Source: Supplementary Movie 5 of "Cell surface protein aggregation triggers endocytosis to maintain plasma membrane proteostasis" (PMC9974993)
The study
The authors follow how cultured human cells take up proteins from their surface, mainly the receptor HER2 bound by an antibody called BS4, and test which cell machinery the uptake needs.

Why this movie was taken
It tests a drug, EHT1864, that inhibits Rac1, a small GTPase that regulates actin. Cells carry GFP-GPI, a GFP anchored in the plasma membrane, shown in grey. Two panels play side by side: left, labelled "mock" (before the drug); right, labelled "EHT1864" (after the drug). They appear to show the same cell. The cell line is not named for this movie; it is probably SkBr3 (human breast cancer), used in the related experiments. The paper lists EHT1864 at 25 µM. No antibody is mentioned for this movie. Live imaging was at 37 °C. The printed clock (min:sec) runs from 00:00 to 30:00 in both panels; 91 frames make about 20 s per frame, although the methods give 10 s. The delay between drug addition and the right-hand 00:00 is not stated. No scale bar is given.

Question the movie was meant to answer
How does the plasma membrane behave over time without and with the Rac1 inhibitor, and does it differ between the two?

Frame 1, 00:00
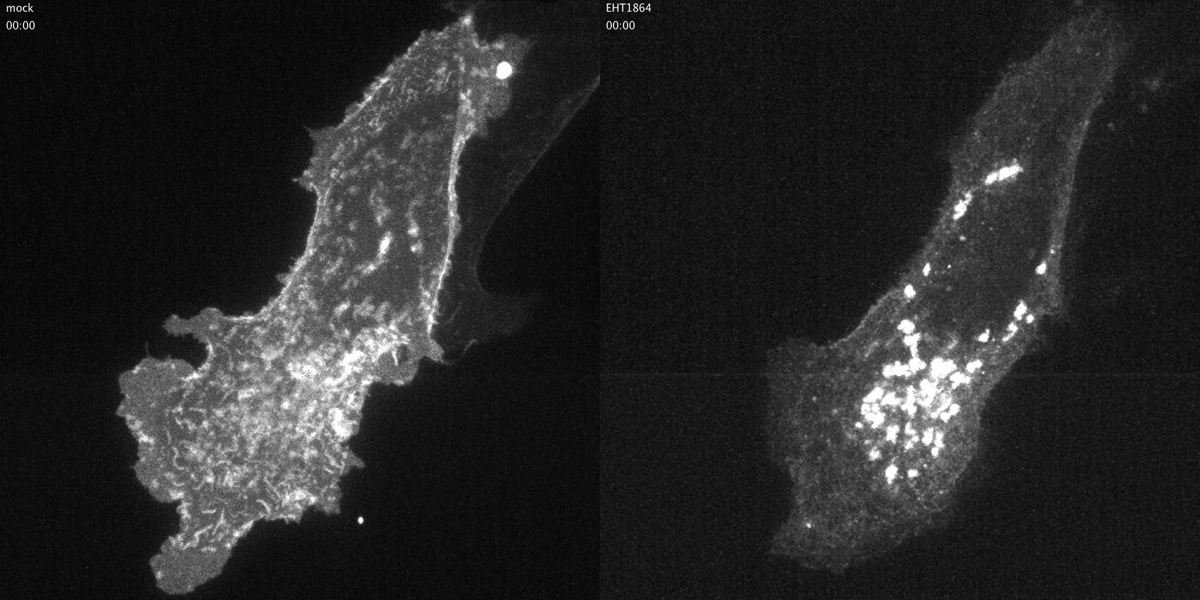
The plasma membrane of a probable breast cancer cell is made visible here by GFP-GPI, a lipid-anchored protein in its outer leaflet, so signal rises wherever membrane is folded or stacked. In such cells, active Rac1 normally recruits the WAVE complex and Arp2/3, whose branched actin pushes out thin lamellipodia and raises ruffles; ruffles that close over can engulf surface proteins and fluid. EHT1864 displaces nucleotide from Rac proteins and holds them inactive [PMC5400625], so the experiment asks how much of this membrane activity depends on them.

Before the drug, the cell looks ready for such activity: broad, thin lobes extend from its margin, short spikes project between them, and its surface carries many curved ridges, probably ruffles or microvilli-like folds. One intensely bright body, of unknown nature, sits in the thin sheet at its narrow end. A single frame cannot show whether any of this moves.

With the drug, the cell keeps its elongated outline but has a smoother margin and hardly any ridges. GFP-GPI is dim across the surface and concentrated in compact clusters, mostly in the wide end and along the sides of a dark oval that is probably the nucleus. These are probably internal compartments such as endosomes, although surface aggregates are not excluded. A second, dim cell alongside is also fainter and carries a few bright spots, so the change may not be confined to one cell. The difference already exists at 00:00. Bleaching could dim the surface, and a deeper focal plane could both hide folds and reveal compartments that were already there.

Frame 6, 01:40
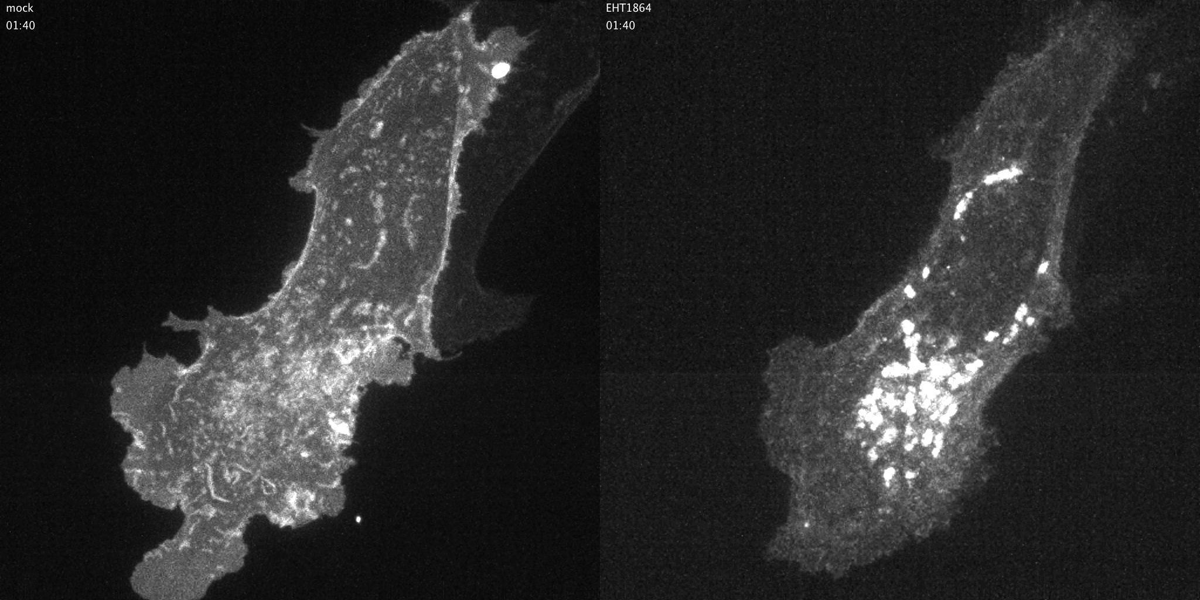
Before the drug, the cell's surface is in constant motion, so many of the ridges seen earlier are moving folds rather than fixed relief. Within 100 s the side lobe of the wide end creeps outward and the lobe at the tip broadens, both staying evenly dim as expected of thin, flat lamellipodia. Behind the side lobe, short ridges give way to a longer curved fold, while near the tip ridges lengthen and bend into hooks and small loops. Branched actin polymerisation is probably driving both. Loops could be ruffles curling toward closed cups, but no closure or uptake is visible.

With EHT1864, the clusters barely shift and no comparable ridges arise, although the wide end's margin still pushes out small, shallow bulges. Protrusion is therefore reduced, not abolished; incomplete Rac1 inhibition or other actin regulators such as Cdc42 could sustain it. The clusters' stable positions around the nucleus fit internal compartments, but do not prove that they are inside.

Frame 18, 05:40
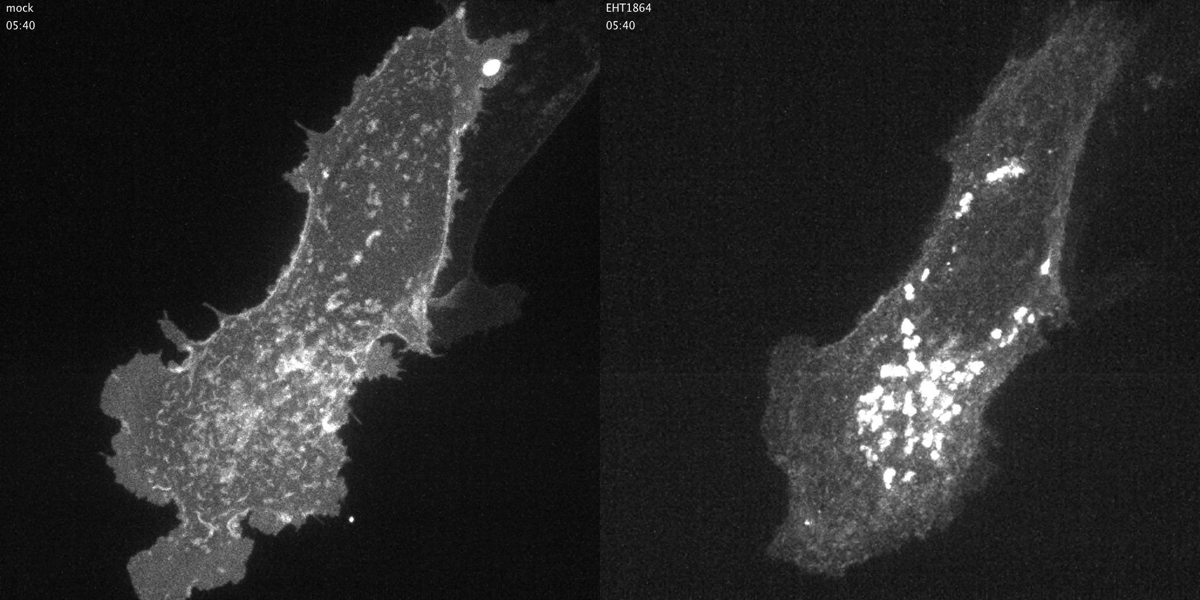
Before the drug, the cell remodels its surface within minutes, and now shifts from large ruffles toward flat spreading. Near the neck of the tip lobe, the hooked folds become a larger loop, then an angular ridge, then a narrow loop at 03:40. That loop shrinks to a small clump by 04:20 and is lost by 05:00, leaving mostly short ridges. It may have closed as a cup or simply collapsed into the surface; no vesicle can be followed inward, so uptake is unproven. Along the nearby margin, stacked membrane flattens into an even, spiky-edged sheet, while the side lobe keeps advancing. In other cells, lamellipodia that grip the substrate spread, whereas poorly attached ones fold back as ruffles; better adhesion could explain this switch.

With EHT1864, no such cycle appears over the same four minutes. The margin changes only slightly, and the clusters mostly hold position, with a minor regrouping at one end of the nucleus, consistent with slow-moving internal compartments.

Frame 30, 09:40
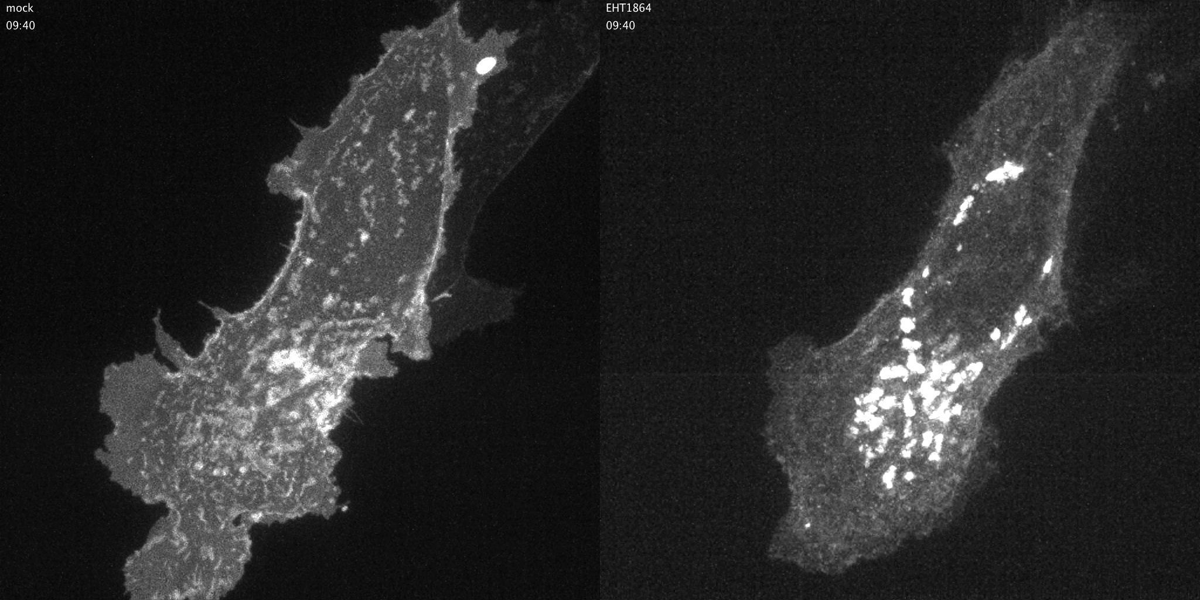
Before the drug, the cell keeps redistributing its membrane activity. The flat tip lobe regains long, bent ridges from about 07:40, so its earlier smooth state was temporary. A small lamellipodium widens on the flank beside the nucleus, while part of the wide end's opposite margin draws back slightly and leaves fine spikes, probably retraction fibres or filopodia. Such local switching fits patchy Rac1 activity, with actin assembly rising in one region as it falls in another.

Between the nucleus and that margin, GFP-GPI gathers into a curved band, most compact around 07:40 to 08:20, then broadens into an irregular patch. This could be a tall ruffle folding over, but GFP-GPI in a recycling compartment near the nucleus could look similar; neither closure nor inward movement is resolved.

With EHT1864, the outline and clusters hardly change. Two neighbouring clusters beside the nucleus briefly align into a streak and separate again, so they retain limited mobility without visible ruffling.

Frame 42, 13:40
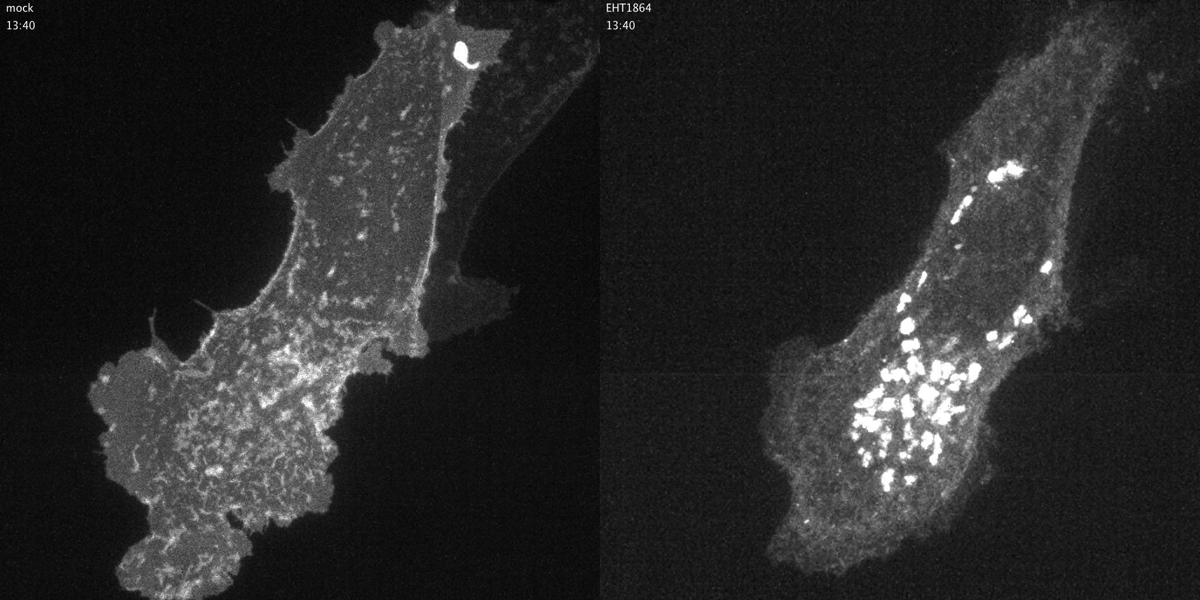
Before the drug, the cell disperses its concentrated membrane and resumes growing where its edge had drawn back. The GFP-GPI patch between nucleus and margin stays compact until about 11:00, then breaks into a mesh of short strands that keeps rearranging. No discrete vesicle emerges, so this looks more like unfolding surface than completed uptake, although a tubular recycling compartment spreading out remains possible. Along that margin, small rounded lobes replace the fine spikes from about 11:40, suggesting renewed branched-actin assembly. The side lobe no longer gains ground at its front but fills in against a neighbouring spike, and a bright spot, then a curved fold, forms at their junction, perhaps as membrane buckles there. Ridges above the nucleus line up in rows until about 12:20, then become sparser and shorter.

At the narrow end, the intensely bright body, until now a compact oval, stretches and bends into a comma with a thin tail between 13:00 and 13:40. It is therefore deformable, perhaps a large membrane-bound compartment or membrane stack being pulled, but its content and depth cannot be read from the membrane label.

With EHT1864, the cell shows no comparable rebuilding: its clusters make only small shifts and its margin only slight changes. Clusters and patch lie in similar perinuclear regions, but this does not establish that they are the same compartment.

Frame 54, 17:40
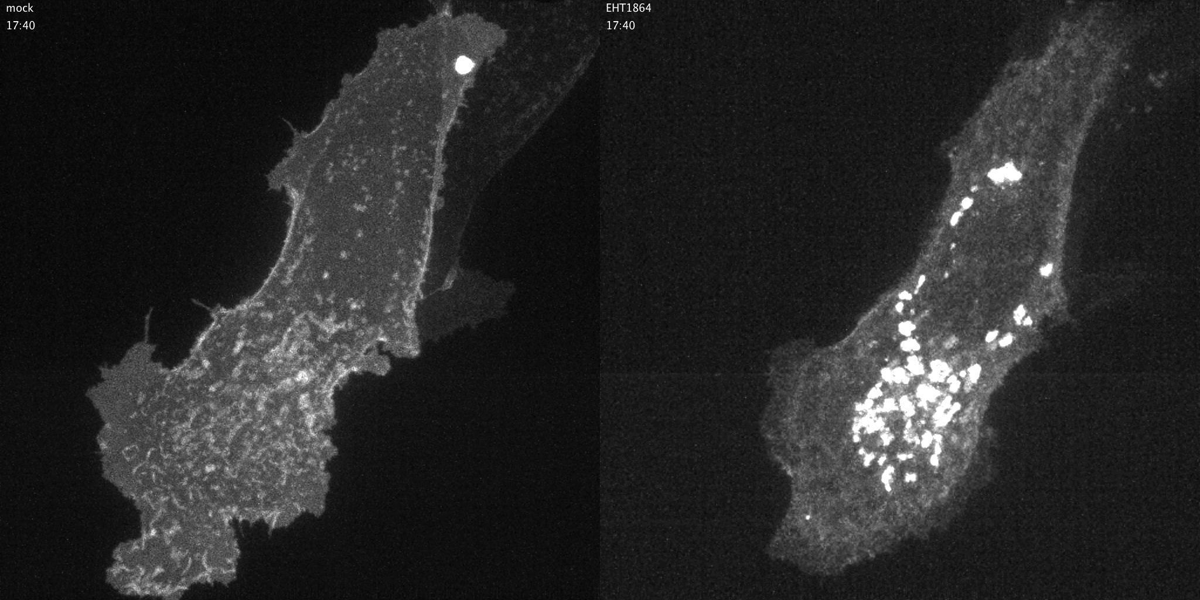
Before the drug, the cell trades some of its concentrated folds for flatter, broader membrane. The patch between nucleus and margin keeps thinning into scattered strands, and ridges above the nucleus shrink to short flecks, which fits unfolding more than uptake. At the narrow end, the notched margin fills out into a smooth lamellipodium, probably driven by renewed branched actin, while the bright body beside it draws in its tail and rounds up again by about 15:00. The fold where the side lobe met the spike flattens away, so that buckling was temporary.

Folding persists elsewhere. Inside the side lobe, a curved ridge bends from about 15:40 into a small, nearly closed ring by 17:40, possibly a forming cup, though sealing and internalisation are not shown. The tip lobe keeps long ridges while its inner side draws back, leaving fine spikes near the neck.

With EHT1864, the cell still does not ruffle. The cluster at the far end of the nucleus becomes more compact and a nearby streak separates into beads, again showing only small local movements.

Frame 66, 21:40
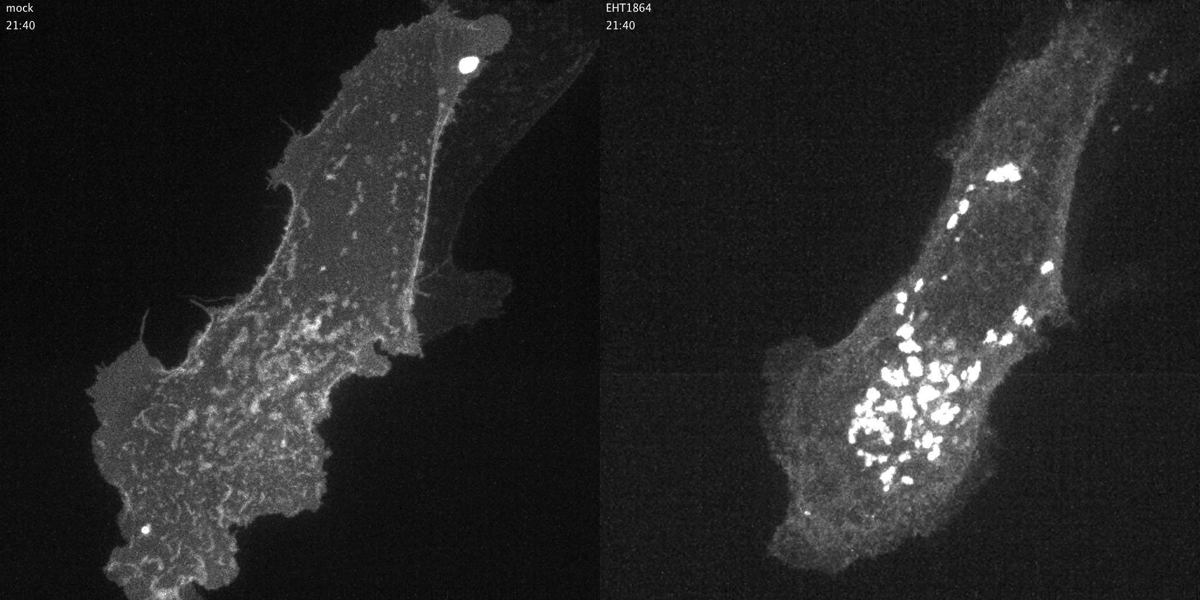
Before the drug, the cell keeps folding and releasing membrane, and may now make its best candidate for a closed cup. At the tip-lobe neck, a faint spot and attached strand swell into a blob by 19:00, look loop-like at 19:40, then condense by 20:20 into a very bright, round spot that still persists at 21:40. This fits a ruffle closing and contracting, but a compact surface clump could look the same, and inward movement is not resolved.

The side-lobe ring opens into short ridges by about 19:00, arguing against its having sealed. The patch near the nucleus re-condenses into short bands around 19:00 to 19:40, then loosens again, so its earlier thinning was not a steady decline. Flecks above the nucleus lengthen into ridges, while the margin beside the tip lobe turns from notched and spiky to fuller, probably through renewed actin-driven protrusion.

With EHT1864, perinuclear clusters regroup only slightly and no comparable ridges or cups appear.

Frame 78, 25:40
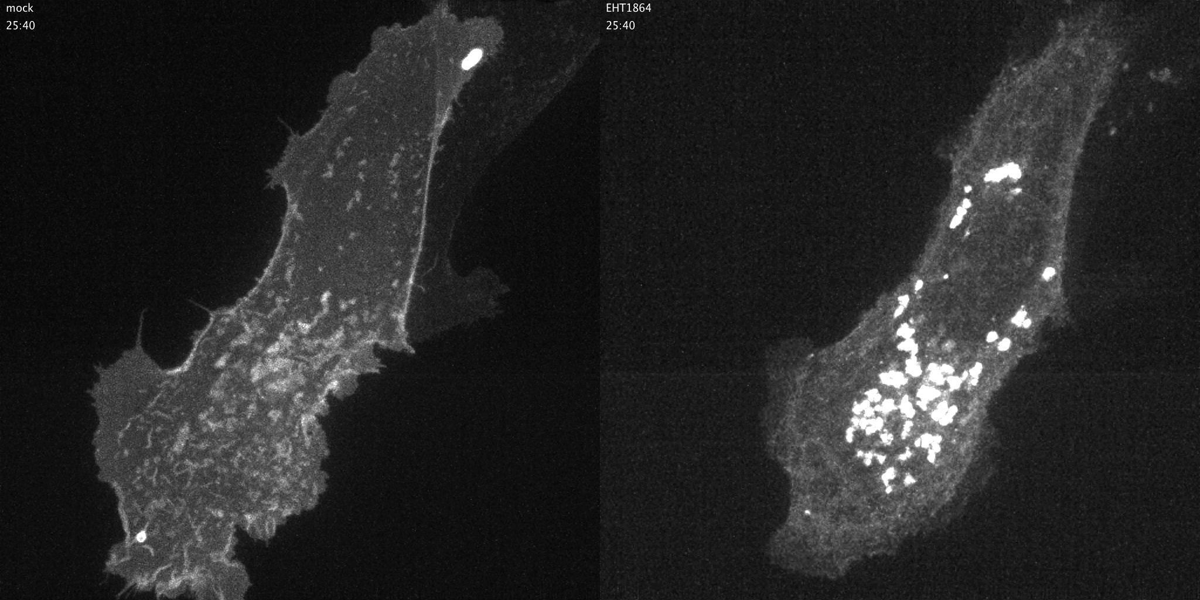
Before the drug, the cell keeps making short-lived folds while the side lobe, which had spread early and then held its place, now clearly draws back. Protrusion there was thus reversible, probably as actin assembly or adhesion weakens.

The best cup candidate does not behave like cargo heading inward. The bright spot at the tip-lobe neck persists for the whole interval but shifts slightly toward the tip and margin. From about 23:40 a thin stalk runs from it toward the cell body, by 24:00 its centre looks darker, and from 24:40 it stretches into a drop along the stalk. The stalk could be a membrane tubule leaving a sealed compartment, or a neck or fold still joining it to the surface; uptake is still unproven.

Two hooked ridges elsewhere in the wide end, seen at 22:20 and from 23:00 to 24:00, each vanish within about a minute, probably as local actin support is lost. Beside the nucleus, the mesh gathers again into a broad patch by 25:40. On the adjacent margin, one rounded lobe shrinks to a spiky edge while small lobes fill the neighbouring hollow, again suggesting locally shifting actin assembly.

With EHT1864, clusters barely move. Fine surface lines become clearer by 25:40, but a focus change could explain this, and no ruffles form.

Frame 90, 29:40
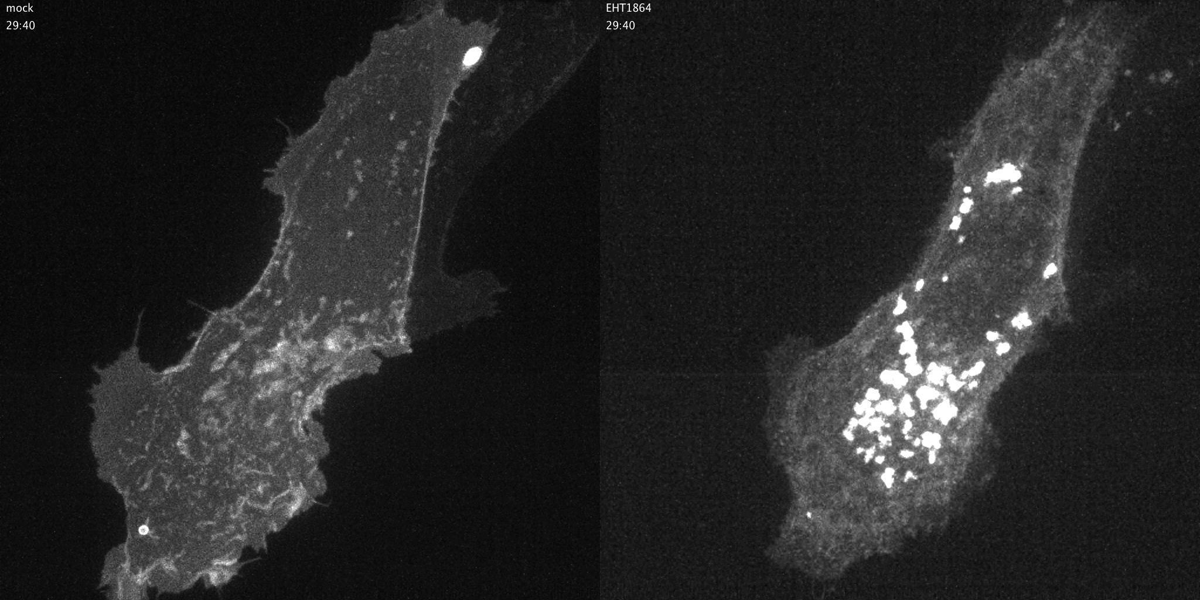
Before the drug, the cell shows a rounded, membrane-bounded structure at the tip-lobe neck, its strongest evidence yet for a closed cup. The drop rounds up from about 27:00 into a ring with a dark centre and, to 29:40, moves back by about one ring diameter, away from the tip and toward the cell interior. The nearby margin draws back too, so the ring's distance from the edge hardly changes. The thin stalk stays attached and a second strand appears by about 28:20. Membrane around a fluid-filled space, such as a young macropinosome, would look like this, and macropinosomes in other cells send out recycling tubules [PMC8325962]. However, unsealed cups in macrophages can also turn into tubules [PMC8203412], so the strands do not show that it has closed, nor is depth resolved.

Elsewhere, the side lobe continues to withdraw, giving back nearly all the ground it had gained. The far end of the wide region raises a loop, then long converging folds that crowd against the margin by 29:40. Near the nucleus, the edge hollow deepens and bright membrane stacks along it as a neighbouring lobe broadens, again pairing local retraction with protrusion.

With EHT1864, one streak beside the nucleus separates into beads, but the cell forms no comparable ruffles or rings. Dynamic folding remains largely absent, consistent with a Rac1 requirement.

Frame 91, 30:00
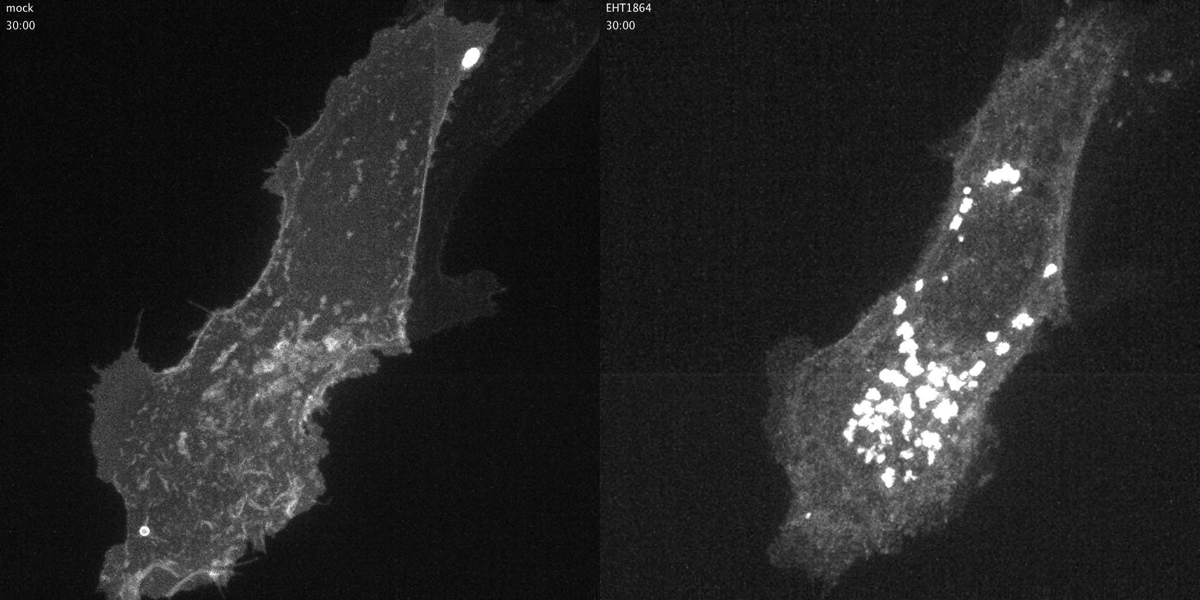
Before the drug, the cell is still refolding its surface when the recording ends, and 20 s is enough to alter individual ruffles. At the far end of the wide region, the long fold joined to the margin bends more sharply. Its inner end becomes a narrow loop, while the membrane crowded at the edge thins to a streak, probably because actin support shifts along the ruffle. Membrane stacked along the hollow beside the nucleus also narrows slightly. The ring at the tip-lobe neck keeps its shape, dark centre and attached strand, fitting a stable compartment, but sealing and depth remain unproven.

With EHT1864, the clusters and outline are unchanged. The pre-drug cell ends without perinuclear clusters in view; its only comparably bright objects are the body at the narrow end and the small ring. The clusters either formed between the recordings or lay outside the plane imaged before. In another movie of this study, a cell without the inhibitor already has bright perinuclear GFP-GPI, so the drug need not have created them.

Lost ruffling fits Rac1 inhibition. In a companion movie, a cell filmed twice, the second time with BS4 antibody instead of inhibitor, still ruffles when its second recording starts, which argues against repeated imaging alone. Its surface smooths later in that recording, however, so time, light and focus cannot be excluded for this cell.

